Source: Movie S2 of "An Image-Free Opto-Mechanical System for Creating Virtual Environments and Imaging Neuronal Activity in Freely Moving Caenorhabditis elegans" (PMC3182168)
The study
The authors build a microscope system in which light from a fluorescent target falls on a four-quadrant photomultiplier, whose signals drive a motorized stage to recenter the target. Most experiments use the worm C. elegans.

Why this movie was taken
It is a performance test in another animal, a Drosophila larva crawling on a thin agar layer on a coverslip. The probe YC3.60 labels glutamatergic neurons (OK371-Gal4 driving UAS-YC3.60), and these neurons are the tracking target. Top panel: whole-animal view from the 4x spotting camera, in infrared light; neuronal fluorescence is not displayed. For similar movies the paper says the bright ring is reflectance from the 63x objective beneath the preparation. Because the stage moves, position in the picture is not position on the agar. Bottom panel: velocity (µm/s) against time (s), with a red dot marking the current frame; the complete trace is always visible. The meaning of the velocity sign is not stated for this movie. The time axis covers about 54 s. No scale bar.

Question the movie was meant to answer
Can the system follow a target in a freely crawling fly larva, and over what range of speeds?

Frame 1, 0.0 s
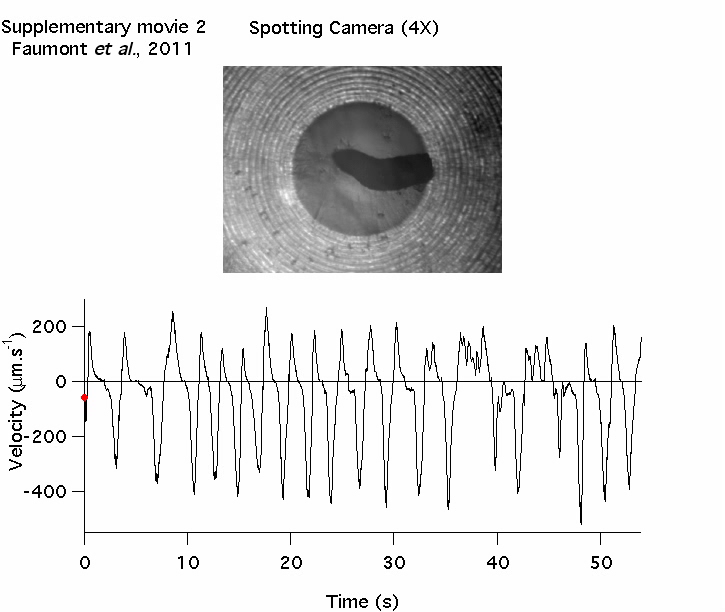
The animal is a Drosophila larva, a soft, segmented tube that crawls by passing waves of muscle contraction along its body wall. In flies, glutamate is the transmitter at the neuromuscular junction, so OK371-Gal4 puts YC3.60 in the motor neurons that drive these muscles, along with other glutamatergic cells. Most of their cell bodies lie in the ventral nerve cord, toward the front of the body, which is probably the bright target being tracked. YC3.60 is a calcium sensor, but here its fluorescence serves as a beacon and no neuronal activity is shown. In other studies of forward crawling, the wave starts at the tail and runs to the head, moving the internal organs along in pulses rather than steadily. The test is whether the stage can follow a target that repeatedly surges and stalls.

At the start the larva lies gently curved on the agar, with one tapered end, probably the head, near the middle of the dark central disc and the broader body reaching the disc's rim. The target moves slowly, about −60 µm/s, between larger swings. The trace for the whole run alternates between roughly −300 to −500 and +100 to +270 µm/s, fitting a rhythmic stride, although the sign cannot yet be assigned to forward or backward. One still frame cannot show a wave's direction.

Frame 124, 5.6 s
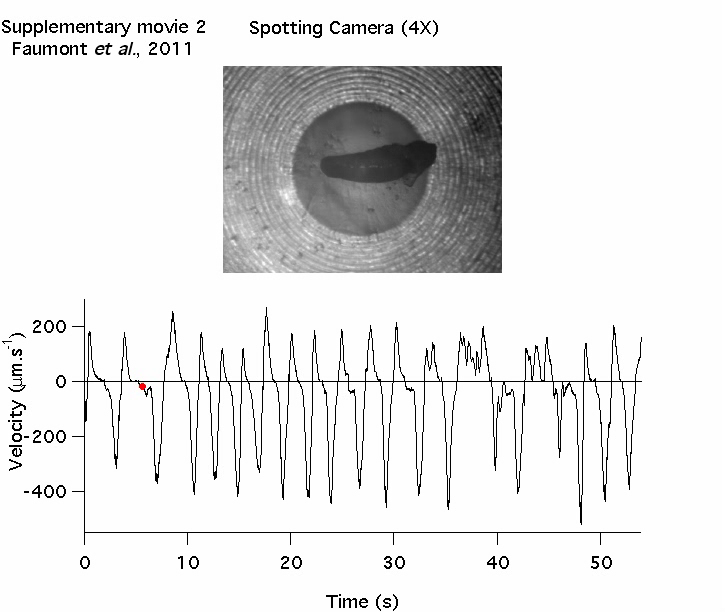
The larva completes a stride that carries it backward, broad end first, and it is now stalled before the next surge. As the target accelerates toward a peak near −310 µm/s at about 3 s, the body shortens mainly by drawing in the tapered end, and marks on the agar slide past the body toward that end. The body then lengthens again as velocity swings to about +170 µm/s and settles near zero, reaching about −20 µm/s now.

This fits a contraction pulling the nerve cord toward the broad end, followed by relaxation and re-extension, with the positive swing perhaps a partial rebound. If the target sits over the objective's centre, it lies about a third of the body length from the tapered tip. That suits the ventral nerve cord, so the tapered end is very probably the head and negative velocity is probably backward travel. In the authors' companion worm movies, negative velocity is likewise labelled reverse. A segment-by-segment wave cannot be resolved here. Through the surge the larva stayed over the objective, so tracking held.

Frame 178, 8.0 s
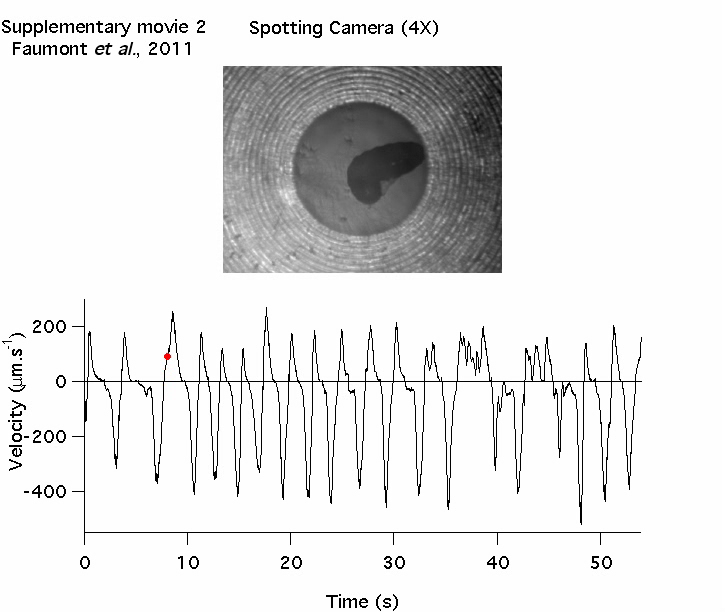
The larva makes a second backward stride and then turns its head end, bending it sharply to one side. After hanging almost still until about 6.4 s, the body shortens as the target reaches about −370 µm/s near 7 s, and the agar marks again slide toward the tapered end. That end is drawn in by about 6.8 s, the broad end only by about 7.4 s. This order fits a contraction wave running from head to tail, as in backward crawling in other studies (PMC11265794).

The head end begins to angle as the surge fades, and by 8.0 s it is hooked while the rear half stays nearly straight. Muscles on the inside of the bend are probably contracting more strongly than those opposite; in other studies larvae sweep the head by such one-sided contraction of anterior segments (PMC3156121), to sample their surroundings and reorient.

Velocity is now about +90 µm/s and rising while the body is still compact and bent, so this positive swing cannot be simple re-extension; the bend itself may be displacing the nerve cord. The larva remains over the objective, suggesting tracking survives the turn.

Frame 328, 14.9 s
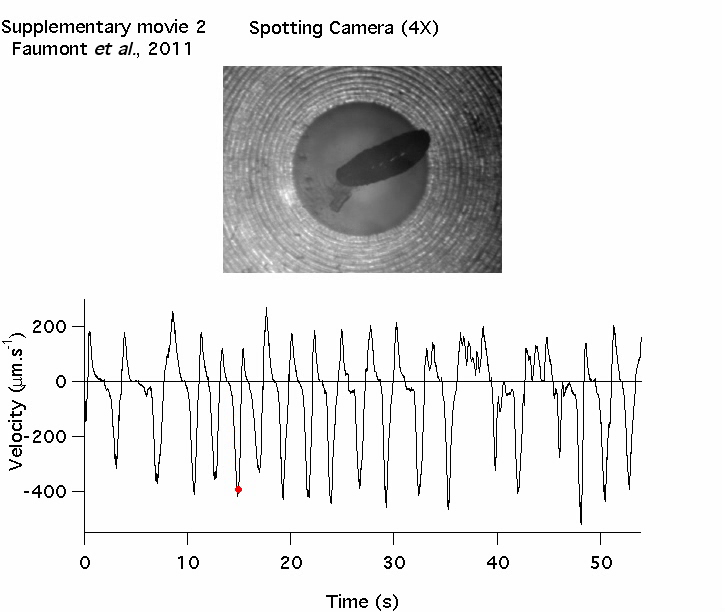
The larva abandons its sharp bend and settles into faster, regular backward strides. It extends the hooked head end by 9.2 s, as velocity passes its +250 µm/s peak, makes one surge while still curved, and is nearly straight by 11.5 s. Shortened postures match the surges near 10.5, 12.6 and 14.9 s (now about −390 µm/s), while long ones match the intervals between. Peaks now come about 2.1 s apart, against nearly 4 s before, with only slightly larger amplitude. The larva has mostly cut the pause between strides, probably because its central pattern generator launches waves sooner.

Debris and marks on the agar drift past the body toward the tapered end and beyond, so the larva is still advancing broad end first. With the tracked nerve cord lying nearer the tapered end, this is very probably sustained backward crawling, which in other studies uses head-to-tail waves. The mouth hooks and spiracles are not resolved, so head identity rests on the target's position. While the hook extends, the agar shows the target shifting sideways toward the reaching head, as if the bending end carries the nerve cord with it. The target stays over the objective throughout.

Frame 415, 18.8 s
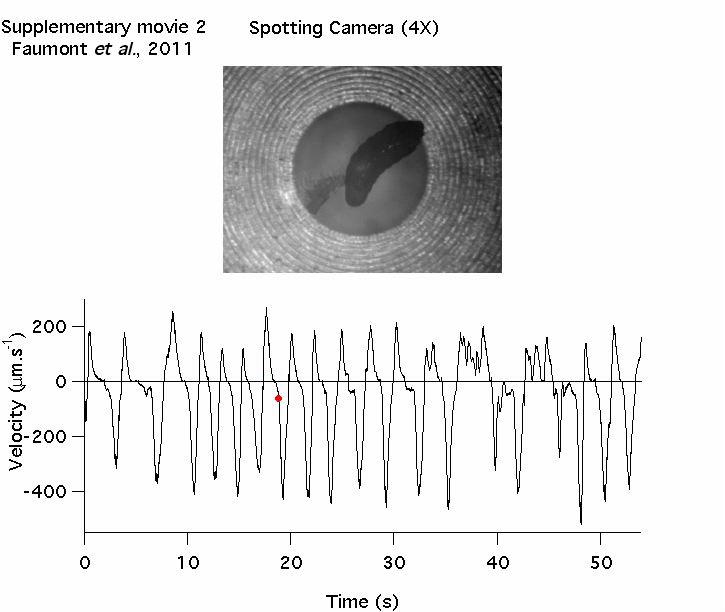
The larva fits a second sharp bend into its crawling rhythm with little delay. It lengthens through 15.5 and 16.2 s, shortens in a weaker surge of about −330 µm/s near 16.9 s, then swings its tapered head end sideways by 17.5 s while the broad half holds its line. It re-extends but stays curved, and at about −60 µm/s it is entering the next surge. The bend probably comes from one-sided muscle contraction.

The two largest positive peaks, near 8.6 and 17.7 s, both accompany bends, and the agar shows the target moving toward the swinging head during this one. This supports the idea that bending and reaching displace the nerve cord. The earlier turn stretched the stride to about 3.6 s, but here it is about 2.4 s, so turning need not stall the stride generator.

A streaked patch on the agar, perhaps the larva's own track, is left farther off the tapered end during the surge, again indicating broad-end-first travel. Larvae typically sweep the head, so a sweeping trailing end adds to the case for backward crawling, though the head itself is not resolved.

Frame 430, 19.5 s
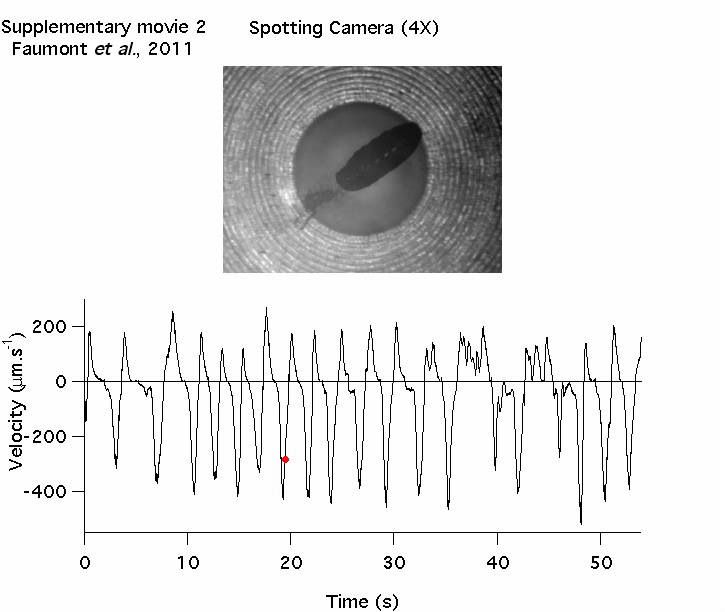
The larva unbends during one strong surge instead of straightening first, so the muscles that end the turn and those that propel the body apparently work in the same stride. The tapered end swings into line as the target accelerates from about −60 µm/s to about −420 µm/s by 19.3 s, and the body is nearly straight before that peak. Contraction passing through both sides of the bent segments could remove the asymmetry, or the body moving off backward may simply pull the end straight.

The body first shortens from the tapered side, then that end reaches away from the tracked target from 19.3 s on, while the blunt broad end rounds off and draws in slightly. This order fits a wave running from tapered to broad end, the direction of travel shown by the patch again receding past the tapered end. With the tapered end very probably the head, this is the head-to-tail wave of backward crawling. The target, still followed, has slowed to about −285 µm/s.

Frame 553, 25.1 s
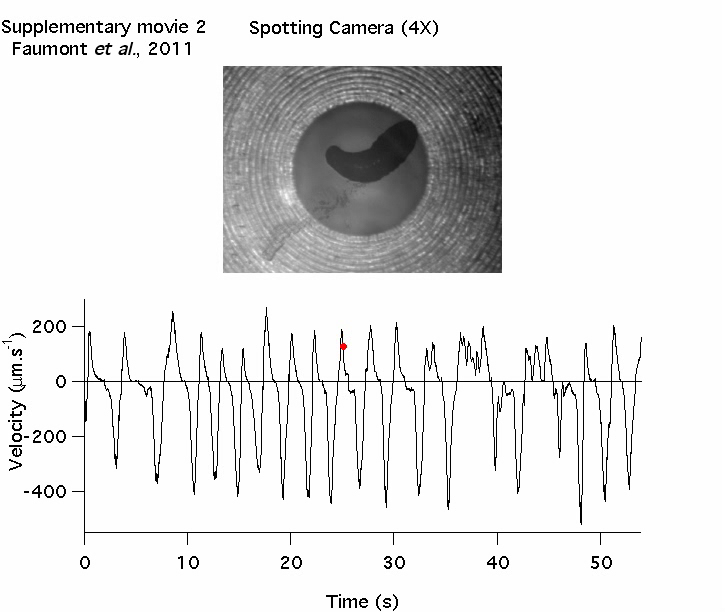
The larva now sweeps its tapered head end to one side and then to the other, fitting both sweeps between strides without losing its rhythm. It shortens into the surge near 21.7 s, then swings that end out by 22.3 s and holds the bend through the near-still phase at 23.2 s. In the next surge, peaking near −440 µm/s at 23.9 s, it draws the end in, then extends it to the opposite side by 25.1 s, with velocity at about +130 µm/s. Surges stay about 2.1 to 2.5 s apart, so the stronger contraction probably switches sides while the stride generator runs on.

The broad half keeps its line and the agar patch recedes farther off the tapered end, so these trailing sweeps barely steer the larva. Such alternating sweeps are more typical of a head, in keeping with backward crawling.

One earlier idea weakens: these bends bring positive peaks of only about +190 µm/s, barely above the straight stride near 20 s, so bending alone does not explain the largest ones.

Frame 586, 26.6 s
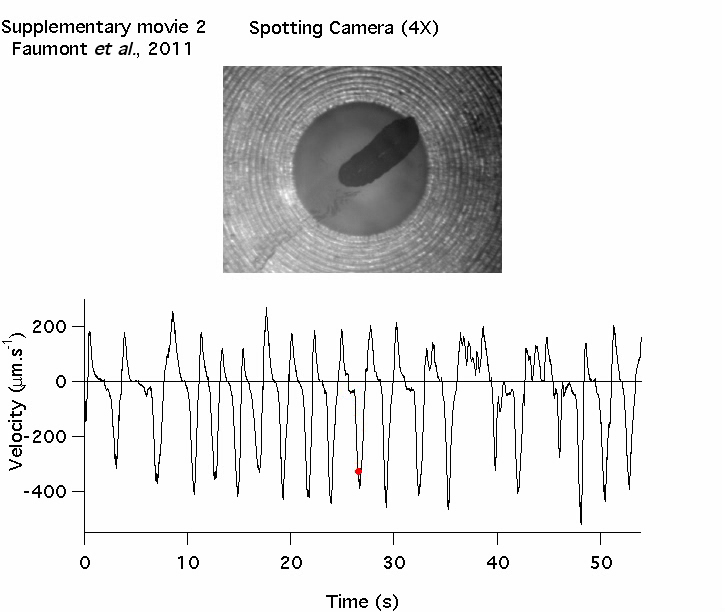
The larva holds its bend through a longer pause, then straightens and launches the next stride together. From 25.1 to 26.1 s the tapered end stays curled to one side, which probably needs sustained one-sided contraction, while the target slows from +130 to a creep near −40 µm/s. The end then draws in, and the body is short and nearly straight by 26.6 s, at about −330 µm/s and still accelerating. As at 19 s, unbending falls within the surge, so the propulsive contraction may override the bend.

During the pause the broad, leading end becomes narrower and knobbed, before the tapered end moves. It may be loosening its hold on the agar, but this complicates the simple tapered-to-broad wave proposed earlier.

The agar patch recedes mainly during the surge, so this is when the larva advances. This surge comes about 2.8 s after the last, so the rhythm is less unaffected by sweeps than I suggested. Tracking holds.

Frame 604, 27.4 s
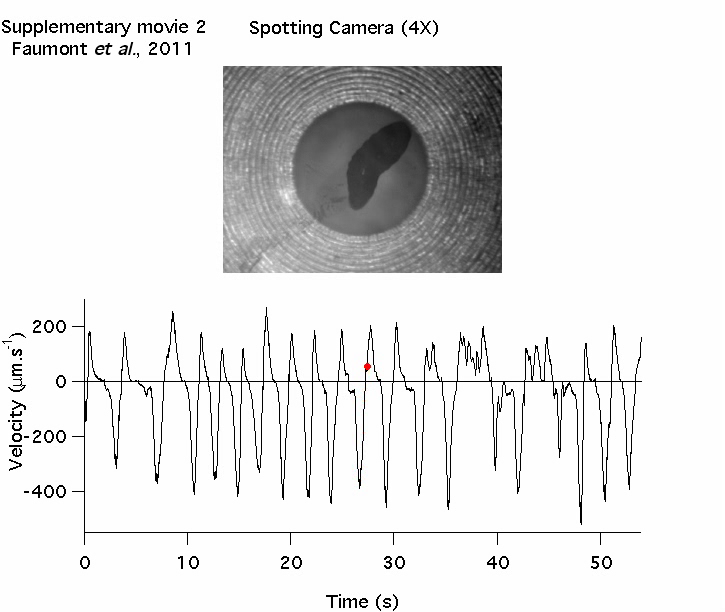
The larva finishes its surge and starts another sweep in the same stride, bending the tapered end before re-extending it. The target peaks near −390 µm/s at 26.7 s. By 26.9 s, as it slows, the still short, blunt end angles to one side, and by 27.1 s it is distinctly hooked. Only then does that end narrow and lengthen, reaching out by 27.4 s as velocity crosses zero to about +55 µm/s. The bend probably begins with one-sided contraction of compressed segments. Relaxing circumferential tension is not needed for extension: fluid displaced from segments shortening elsewhere could lengthen the end.

Meanwhile the broad end rounds and draws slightly toward the target. With shortening now on that side and lengthening on the other, the tapered-to-broad wave regains some support despite the knobbed broad end seen earlier. The surge straightened the body only briefly, so propulsion may interrupt the bending drive rather than end it. Tracking holds through the reversal.

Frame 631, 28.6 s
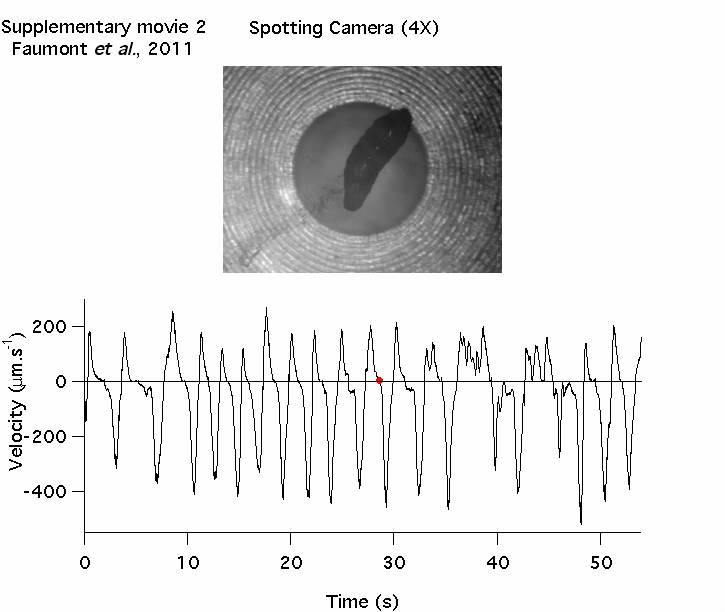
The larva re-extends after its surge, opening its bend and reaching out with the broad, leading end before the next stride. As velocity climbs to about +200 µm/s near 27.7 s, the bent half straightens, leaving only a slight curve by 28.0 s. Unbending here falls in the extension phase, so my idea that propulsive contraction ends bends is not general; the one-sided contraction probably just relaxes.

Most of the lengthening is at the broad end, which pushes farther from the target while the tapered tip barely moves relative to it. From 28.0 s that end narrows into a knob, as it did before the last surge, so this is probably a recurring reach rather than simply a loosened grip. Lengthening there could also push the nerve cord toward the head, giving the positive pulse, although most of it comes after the pulse has peaked. If the larva is crawling backward, the knob is the tail, narrowing as it is set down farther back; spiracles are not resolved. The target is now almost still and remains tracked.

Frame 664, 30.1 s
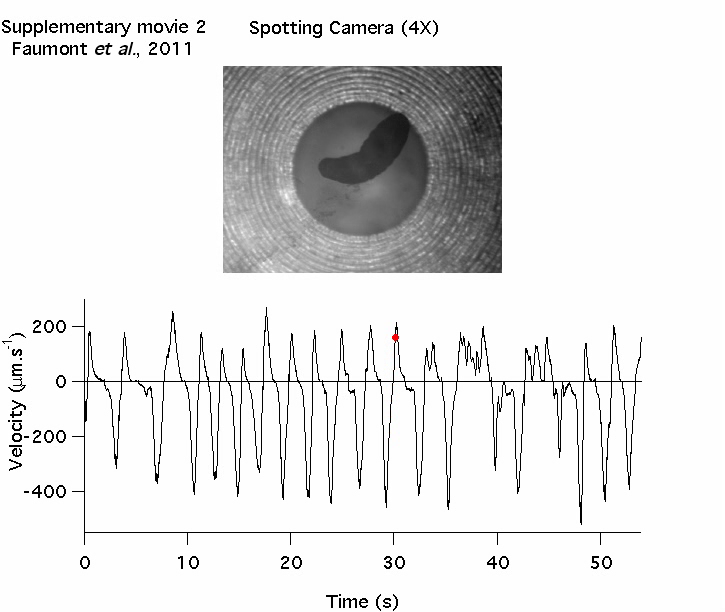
The larva repeats its surge-bend-reach sequence, so coupling a sweep to the end of a stride looks like a recurring pattern. By 29.1 s the tapered half has shortened strongly, drawing its tip toward the target at about −330 µm/s, while the broad end still forms a narrow knob. By 29.4 s, just after a peak near −460 µm/s, the broad end has rounded and the compact tapered end is angling sideways. That order again fits a contraction wave moving toward the broad end.

The tapered end hooks by 29.6 s, then narrows and lengthens as velocity swings from about −20 to +160 µm/s. One-sided contraction probably sets the bend before relaxing segments refill with displaced body fluid.

The broad end stays rounded during this reversal, so my suggestion that its reach drives the positive pulse weakens. Flow or tissue recoil toward the lengthening tapered end is a better guess for what starts it. During the surge the agar slides along the body toward the tapered end, then slips partly back in the reversal, so the larva gains ground broad end first.

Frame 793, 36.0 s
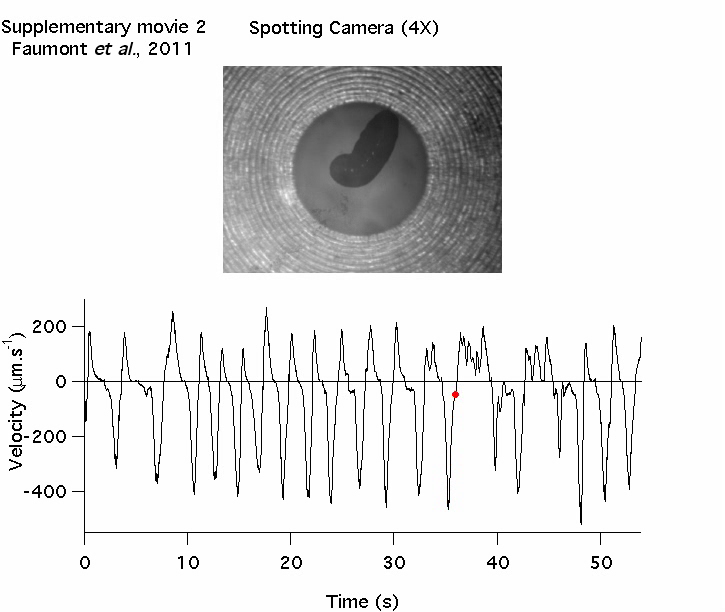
The larva completes two more strides and sweeps its tapered end to opposite sides after them. The first bend opens as the body shortens into a surge peaking near −410 µm/s at 32.4 s. By 33.1 s that end hooks the other way, reaches out almost straight by 34.0 s, and after a −465 µm/s surge at 35.3 s is hooked back to the original side by 36.0 s. The stronger one-sided contraction probably switches sides between strides while the propulsive rhythm continues, now slower at about 3 s per surge.

The broad end narrows into a knob at the start of both surges and is rounded after each, supporting a leading-end reach built into the stride. The intervening positive phase is double-peaked; its second peak falls while the hook opens, so unbending may displace the nerve cord separately.

My claim that these sweeps barely steer now needs softening, because the broad half has rotated modestly. Tracking holds throughout.

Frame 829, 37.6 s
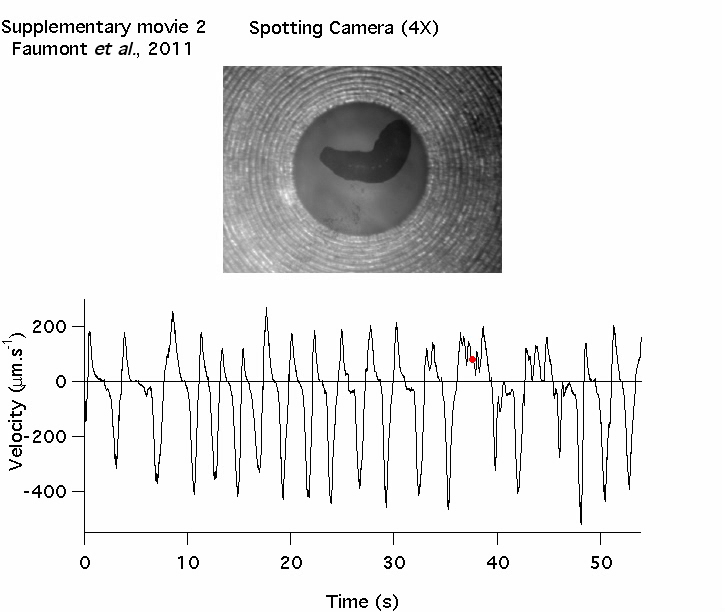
The larva interrupts its surging to make a longer, deeper reach. Its tapered end extends from a blunt hook at 36.0 s into a slim arm by 37.6 s, roughly at a right angle to the broad half. The sharpest fold now lies past the tracked target, toward the broad end. Segments near the tip are probably relaxing and filling with displaced fluid while one-sided contraction holds, or shifts to, the mid-body.

The target reverses through zero to about +165 µm/s by 36.5 s, then stays positive but uneven, at about +80 µm/s now. Meanwhile the broad end draws somewhat closer to the target and marks on the agar slip back from the direction of the reach. The nerve cord is therefore probably being carried toward the tapered end, which supports flow or tissue recoil as a source of positive velocity.

Such a deep, sustained reach looks more like head-led reorientation than a passive trailing bend, agreeing with the tapered end being the head. For the moment the backward strides have stopped and the target is being carried headward instead. Tracking holds.

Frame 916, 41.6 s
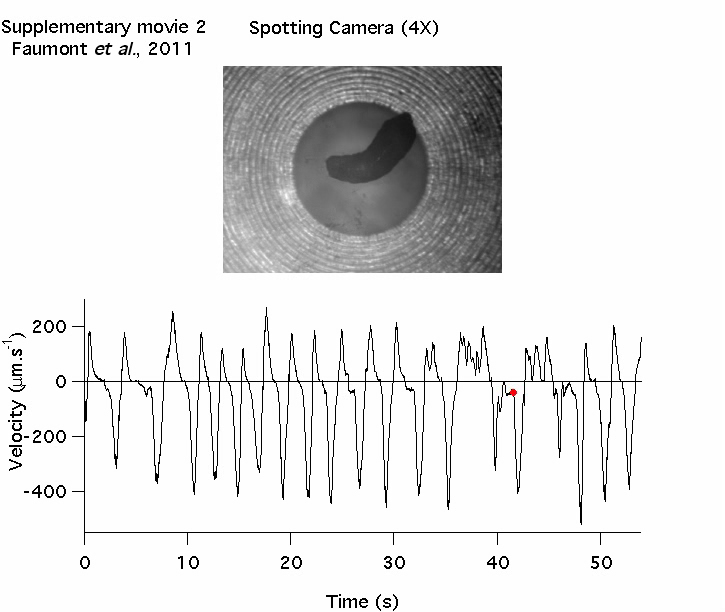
The larva makes a second reach with its tapered end, then gives up the deep fold and returns to its original stride. The end shortens and blunts by about 38.2 s, with velocity down to about +55 µm/s, then stretches into its longest, slimmest arm by about 38.5 s, just as the target's headward movement peaks near +200 µm/s. This pairing again suggests that lengthening there carries the nerve cord toward the tapered end. The repeated withdrawal and extension looks like head probing, or perhaps a failed attempt to crawl head first.

By 39.6 s the end has drawn in and the agar is sliding toward it in a weak surge, plotted slightly later at about −320 µm/s and about 4.5 s after the last. The reach therefore delayed the stride cycle. The fold opens during and just after this surge and the body stays gently curved through the slow creep that follows, so contraction sweeping through the bent segments, or relaxation of the one-sided contraction, may free it. By 41.6 s, at −40 µm/s, the broad end is knobbed and the tapered end is shortening again, as before earlier surges. Tracking holds.

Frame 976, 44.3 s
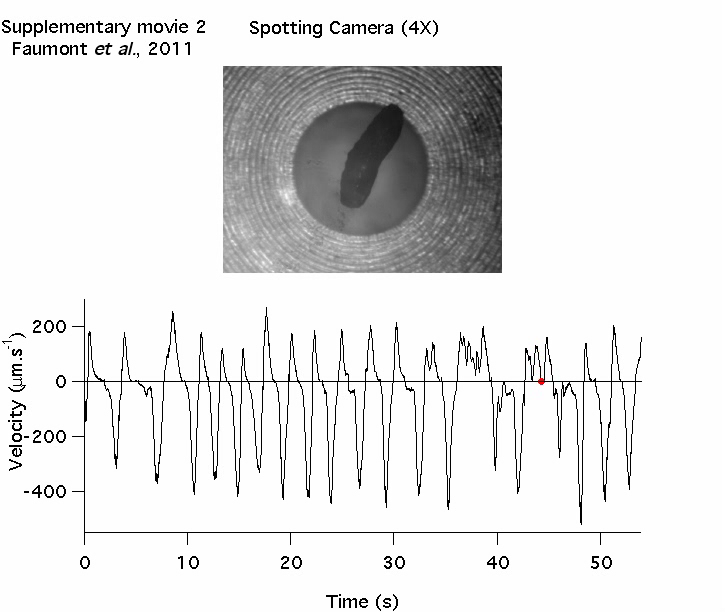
The larva fires one full backward surge, throws its tapered end to the opposite side, then probes with that end instead of launching the next stride. The old bend is gone by 42.0 s, as the body shortens at about −370 µm/s. The surge peaks near −410 µm/s, only about 2.2 s after the previous one, so the stride generator has recovered its faster interval. The still compact tapered end angles the other way at 42.5 s and is hooked by 43.0 s, fitting one-sided contraction that switches sides between strides.

The hook opens between 43.2 and 43.5 s and the tip lengthens into a straight, slender reach by about 43.8 s. The agar shows the target moving headward over much of this time; the plotted second positive pulse trails it slightly. Unbending and lengthening overlap, so either, through fluid flow or tissue recoil, could carry the nerve cord. Velocity is near zero again once the tip has partly withdrawn and blunted at 44.3 s. The broad end has lengthened too, so relaxation is probably widespread. Tracking holds.

